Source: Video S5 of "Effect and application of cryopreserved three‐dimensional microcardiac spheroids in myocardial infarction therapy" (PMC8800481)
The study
The authors make heart muscle cells from human pluripotent stem cells (embryonic, hESC, and induced, hiPSC), test the surface protein CD71 (transferrin receptor 1) as a candidate marker for sorting them, and study small aggregates of the cells for frozen storage and for implantation into rat hearts after infarction.

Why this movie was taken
The text cites Videos S5 to S7 together where it characterises CD71-positive cells from hESC and hiPSC. The movie has no descriptive caption, so which cell line is shown is not known. It is a single panel of cells in a culture dish, in greyscale transmitted light that looks like phase contrast. A red signal is overlaid in the first frame and is absent in the last. Red may be a CD71 label, but neither the text nor the frames say so. No clock or scale bar is visible in the two frames examined; frame interval and magnification are not known.

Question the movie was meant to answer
How do individual cells in the culture behave over time, and does their behaviour relate to the red signal?

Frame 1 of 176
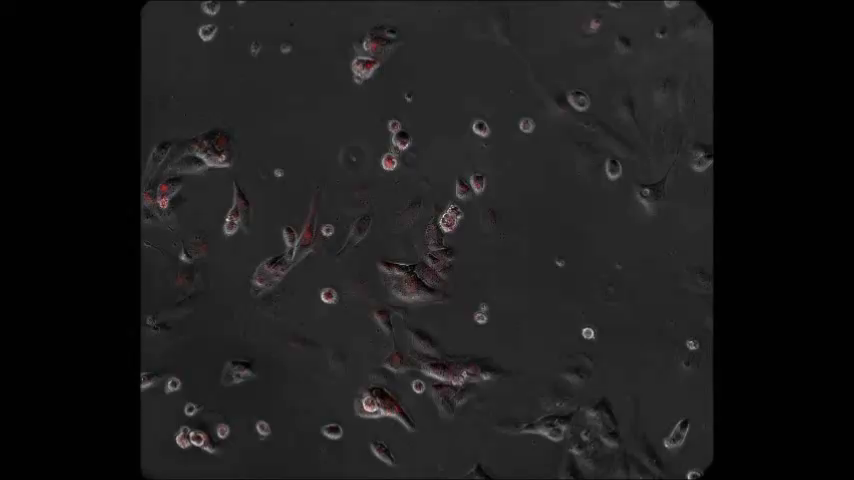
This is a sparse culture of single cells and small groups, probably cardiac cells differentiated from human pluripotent stem cells and then dissociated and replated. Such preparations usually mix cardiomyocytes with fibroblast-like and other non-muscle cells. Cardiomyocytes shorten when calcium released in each action potential lets myosin pull on actin in the sarcomeres, and contacting cells can beat together through gap junctions. CD71 carries iron-loaded transferrin into the cell by endocytosis, supplying iron for mitochondrial respiration, so an energy-hungry muscle cell might plausibly carry more of it. The movie can test whether labelled cells behave differently, for instance by contracting, though the label's identity as CD71 is not confirmed.

At this moment the cells are at very different stages of adhesion. Some have spread or pulled out into spindles with long processes, and several adhere to one another in compact groups, where coupling is possible. Others are round and phase-bright, so they are weakly attached, dying or perhaps dividing; one frame cannot separate these. The label is uneven: it is strong in one spindle cell, several clusters and some round cells, but weak or absent in many others, including the thin, widely spread cells. Signal in round cells could partly reflect dye uptake or autofluorescence in dying cells. Beating cannot be judged from a still.

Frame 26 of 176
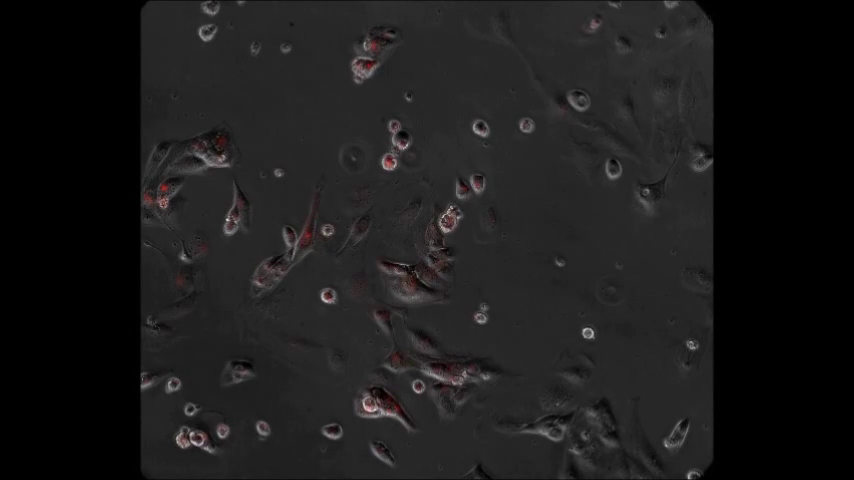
The central cluster and the chain of cells joining it to the granular, phase-bright cell begin to contract at the end of this interval. They lie still until about frame 20. From frame 21 the cell borders inside the cluster shift, and by frame 26 the granular cell has been drawn toward the chain. A fast start from rest in a group of joined cells fits sarcomere shortening after an action potential, with force passing through cell contacts. Crawling or spreading would be slower and would not begin this abruptly in several cells together. No relaxation has been seen yet, so one pull alone does not prove a beat.

The rest of the culture is almost still. Spindle cells keep their processes, and the round cells neither spread, detach nor visibly divide. A small isolated, faintly labelled spread cell shifts slightly over the same frames. The thin processes that look clearer now are better explained by improving video detail than by outgrowth. The label stays in the same cells, and the contracting group is labelled, but so are many cells that do not move.

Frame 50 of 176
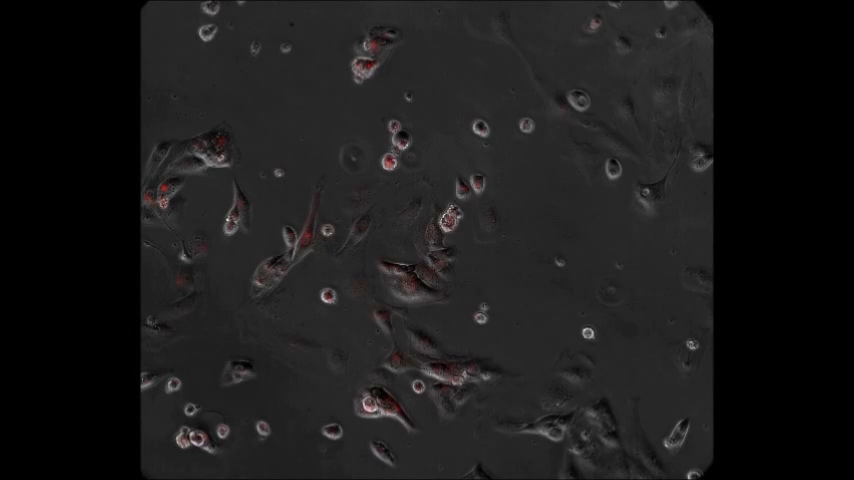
The central cluster and its chain complete a contraction and relax. The granular cell stays pulled toward the chain until about frame 39, by only a few per cent of its own length, then returns in steps and is almost back by frame 50. The folds between the chain's cells shift and recover with it, while nearby round cells hold still, so this is neither drift nor refocusing. A pull that reverses over joined cells is what a cardiomyocyte group should show as calcium triggers shortening and is then pumped back into stores. Blebbing of the granular cell alone would not move the cluster as well. This is probably one beat, though a single cycle cannot show a rhythm.

As that group relaxes, a second labelled group starts to move: the compact cells at the edge of the field, on the far side of the spindle from the cluster, shift slightly by frame 50. The two groups are not in step, so they are probably not electrically coupled. The spindle, the lower chain, the unlabelled spread cells and the round cells remain still. Both moving groups carry label, but many labelled cells do not move.

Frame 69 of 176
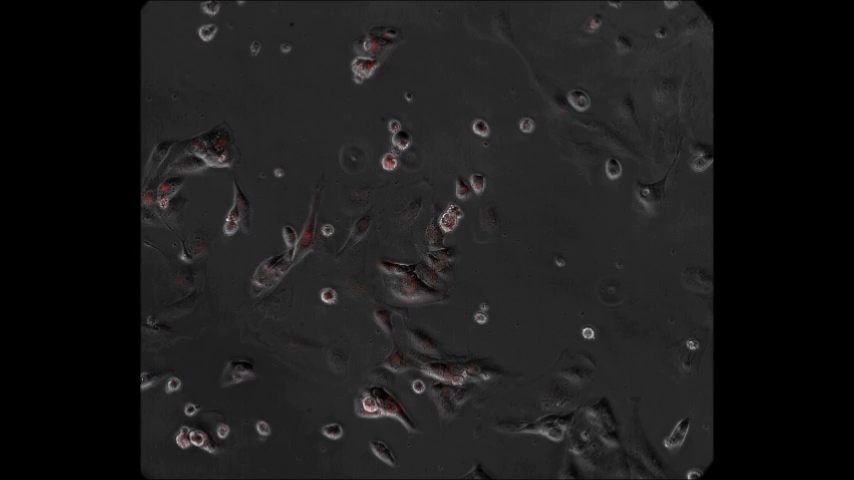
The compact labelled group at the edge of the field finishes a brief twitch while the central cluster rests. Its cells stay shifted for a few frames after frame 50 and are back by about frame 60. This second reversible movement, in a separate group and at a different moment, fits independent cardiomyocytes each firing on their own, rather than a disturbance of the dish. The central cluster, its chain and the granular cell stay in their relaxed arrangement. The spindle, the lower chain and the unlabelled spread cells do not shorten.

The label becomes weaker in one step around frames 60 to 61, by roughly a tenth to a third in different labelled cells, bright clusters included, and is then steady. If it is CD71, loss by endocytosis should be gradual and move signal into internal spots, and bleaching should also be gradual. The whole picture is redrawn at the same moment, so the step is more likely a video effect and should not be read as falling receptor expression.

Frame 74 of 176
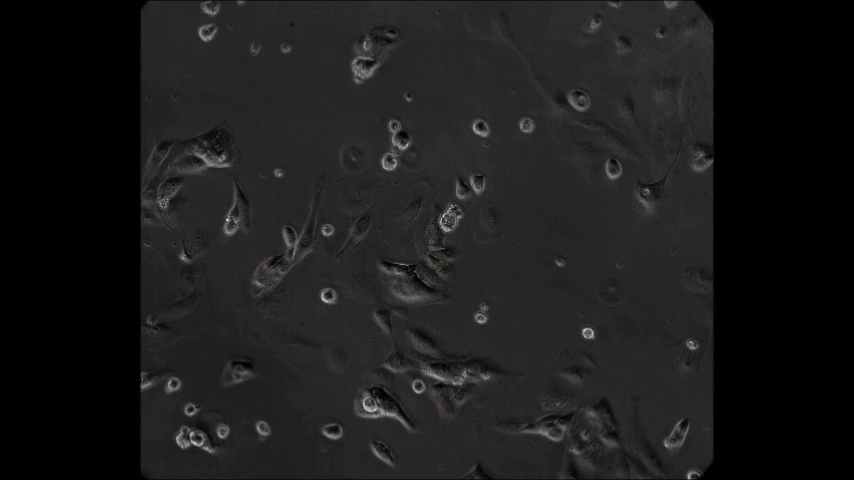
The cells themselves barely change over these five frames, but the label nearly disappears from all of them at once. At frame 74 the spindle cell, the central cluster, the lower chain and the round cells all drop in a single step to roughly a fifth to a third of their previous signal, while their outlines, processes and contacts hold. Receptor biology would not do this: CD71 internalisation should move signal into spots inside the cell, and degradation or shedding should vary between cells this different in shape and attachment. A leaking dye would be similarly uneven, and bleaching would be gradual. The overlay or fluorescence channel was most likely switched off, leaving a residue in the video.

The loss therefore says nothing about CD71 expression. Because the cells have stayed in place, those that carried label can still be identified by position and watched for contraction. The central cluster and its chain are between contractions here. Only the small isolated, faintly labelled spread cell shifts slightly at the end, back toward the place it held before frame 21.

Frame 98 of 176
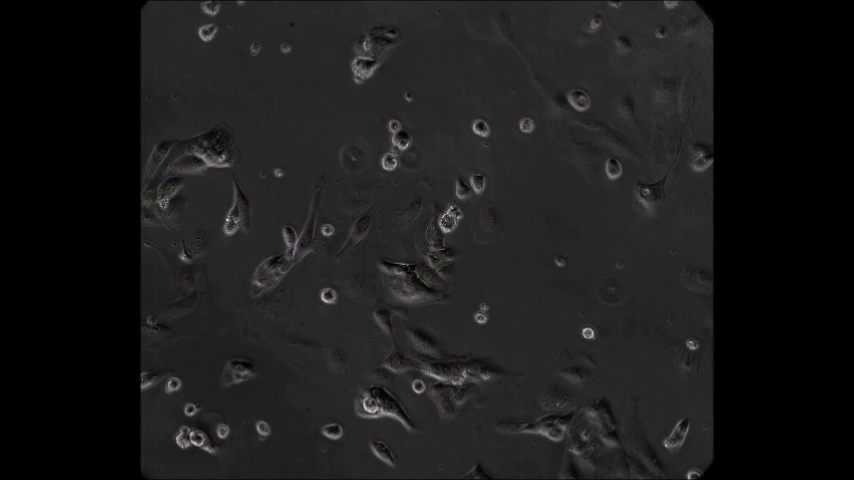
The central cluster and its chain contract a second time, and other formerly labelled cells now contract too. From frame 83 the cluster's borders shift and the granular cell is drawn toward the chain by the same small distance as before, and it is still held there at frame 98. The start comes 62 frames after the previous one. A repeat with the same size, direction and place is strong evidence for a beat driven by sarcomeres. It argues against blebbing or steady non-muscle tension. The cluster reaches its full shift before the granular cell does, so the granular cell is probably a load pulled by the muscle rather than the source of force.

The spindle shortens from frame 88, moving for the first time. From frame 93 a tapered cell shifts together with the round cell attached to it, and the lower chain follows by frame 98. These cells did not move with the cluster's first contraction, so they probably beat on their own slower schedules, though a signal spreading through thin unseen contacts could also give this order. The scattered round cells, and other cells that carried label, stay quiet.

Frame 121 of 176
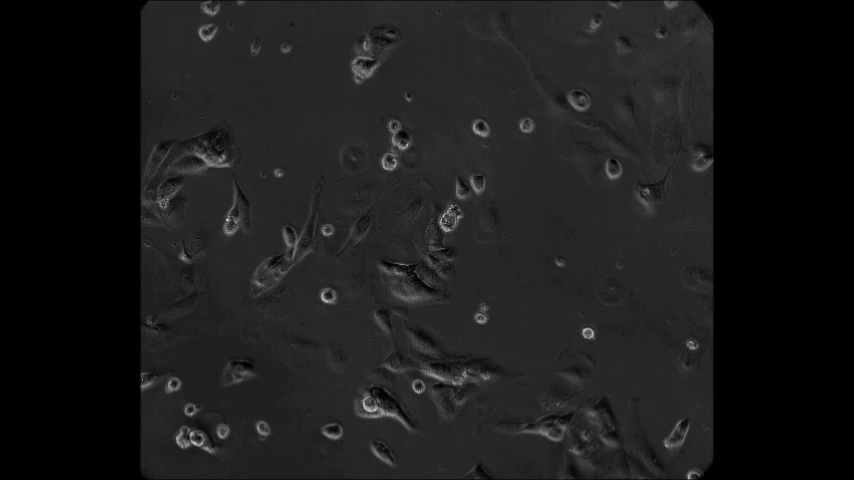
All the cells that contracted now relax. The granular cell is released from about frame 102 and is almost back by frame 107, as the cluster and chain return to their resting arrangement. The spindle lengthens again over the same frames. The tapered cell with its attached round cell, which started later, also returns later, largely by frame 112. The lower chain stays contracted to about frame 106 before letting go. Full return in each place fits calcium being pumped back into stores after a beat, and not blebbing or crawling. The different ends match the different starts, so these cells are not contracting in step.

A large spread group without label, beyond the lower chain, shifts very slightly at about frames 98 to 106 and partly returns. This could be a weak contraction of its own, which would mean that label is not required, but it is close to the limit of what can be seen. The last trace of label clears from almost every cell at frames 119 to 121 as the picture is redrawn, which fits residue of the removed overlay rather than loss of receptor.

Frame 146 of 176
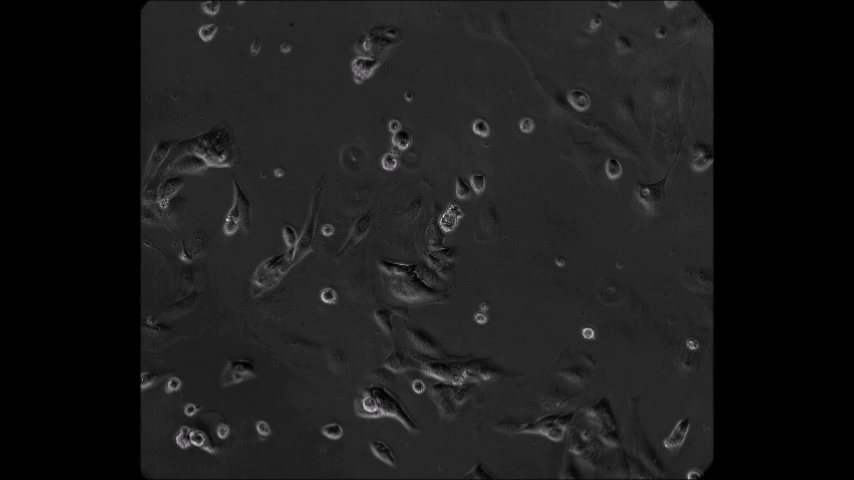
The culture is between beats. The central cluster and its chain stay relaxed through this interval, and the granular cell keeps its resting distance. Rests separated the earlier contractions in the same way, so this stillness is the diastole of a slow rhythm and does not count against beating. In other work, spontaneous firing of cardiomyocytes derived from human induced pluripotent stem cells depends on coupled membrane and calcium clocks (PMC13466060). A long, quiet gap may reflect slow recovery of those clocks, but no voltage or calcium is reported here. At frame 146 the borders inside the cluster begin to shift slightly, before the granular cell moves, which may be the start of another contraction.

The spindle, the tapered cell and the lower chain, all of which contracted once in the preceding frames, do not move here. Their intervals must therefore be long, or their firing irregular. The unlabelled spread cells stay still, and the round cells neither divide nor detach.

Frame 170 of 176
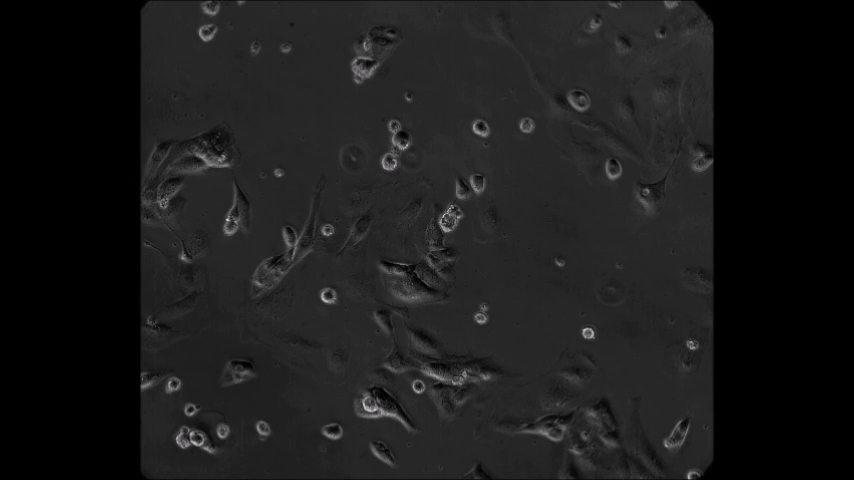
The central cluster and its chain contract a third time and relax again. The cluster moves first, and by frame 150 the granular cell is being drawn toward the chain. The pull is full from about frame 155 to 164, eases in steps, and by frame 170 the cells are almost back in their resting places. Its size and direction match the two earlier contractions, and the granular cell starts about 67 frames after the second, compared with 62 between the first two. Three similar cycles at nearly equal intervals show rhythmic beating, most simply explained by cardiomyocytes in this group firing spontaneously. A dying or blebbing granular cell would not give the cluster and chain the same rhythm.

The spindle, the tapered cell and the lower chain, which contracted around the second beat, do not join this one, so they are not driven by the cluster. The small isolated, faintly labelled spread cell shifts again from frame 155, repeating its movement of frame 74; it may be a slow beater of its own. The unlabelled spread cells and scattered round cells stay still.

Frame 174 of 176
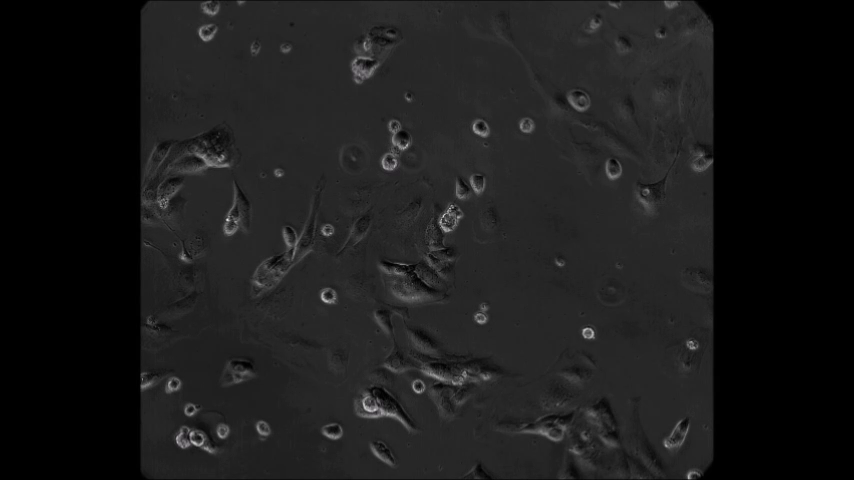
The compact, formerly labelled group at the edge of the field twitches again at frame 174, in the same place and direction as its movement at frame 50. A repeat of the same local shift 124 frames later supports contraction of cells there, at a much slower or less regular rate than the central cluster. Its relaxation has not been seen this time. The cluster, its chain and the granular cell complete the last small part of their return to rest, so the two groups are again out of step. Cells that keep separate rhythms on one dish are most likely not joined by working gap junctions.

The spindle and the lower chain are at rest, the thin spread cells hold their outlines, and the round cells stay round. Every clear contraction up to this point has been in a group that carried label, but many labelled cells, round ones above all, have not moved. The label, whether or not it is CD71, therefore goes with contraction without being enough to predict it.

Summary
This sparse culture probably contains replated cardiac cells derived from human pluripotent stem cells, mixed with non-muscle cells, and several of its cells beat. Cardiomyocytes shorten when calcium lets myosin pull on sarcomeric actin, and junctions can carry excitation and force to neighbours. The central cluster and the chain leading from it contract three times, starting near frames 21, 83 and 146 to 150, and draw the attached granular cell toward them by a few per cent of its length before releasing it. The pull lasts roughly 20 to 30 frames, and relaxed rests separate the beats. The labelled spindle, a tapered cell with an attached round cell, and the lower chain each contract once, starting near frames 88, 93 and 93 to 98. A compact labelled group at the edge of the field twitches near frames 50 and 174. No cell visibly migrates, divides or detaches. The label weakens in one step at frames 60 to 61 and drops at frame 74 in all labelled cells at once while shapes hold, which fits removal of the overlay better than loss of receptor. No clock is available, so the 62 to 67 frame cycle cannot be turned into a rate.

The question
The movie answers this partly. Individual cells and small groups behave differently: some beat, each on its own schedule, and most stay still. Every clear contraction is in a group that carried label, in line with the label marking cardiomyocytes. But many labelled cells, mainly round ones, do not move, and one large spread group without label shifts faintly around frames 98 to 106. Label therefore goes with contraction here but is not enough to predict it, and whether it is necessary is uncertain. The number of beating groups is small, slow beaters could be missed in so short a movie, and the label's identity as CD71 is unconfirmed.

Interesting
First, neighbouring cells keep separate rhythms. The cluster repeats every 62 to 67 frames, the group at the edge of the field moved at frames 50 and 174, and the spindle contracted once. A small isolated, faintly labelled cell repeats a slight shift at frames 74 and 155. They are probably uncoupled pacemakers. Confidence is moderate. Longer recording with a calcium reporter, and connexin 43 staining, would test this.

Second, the granular cell is probably a passive load: the cluster moves first and reaches its full shift before it. Confidence is moderate, because the images are refreshed only about every five frames. Myosin inhibition and troponin T staining would test this.

Third, label in the spindle and in some groups is concentrated in compact patches rather than following the cell edge (frames 1 and 50). If it is CD71, this could be receptor in recycling endosomes; autofluorescent lysosomes or dye taken up by dying cells are alternatives. Confidence is low. Rab11 co-staining, labelled transferrin, unstained controls and a viability dye would separate these.

Fourth, the large, thin spread cells carry little label and show no clear contraction, so they may be fibroblast-like cells with a lower iron demand. Confidence is low, because a thin cell gives less signal per area. Staining for troponin T and vimentin, with label measured per whole cell, would test this.

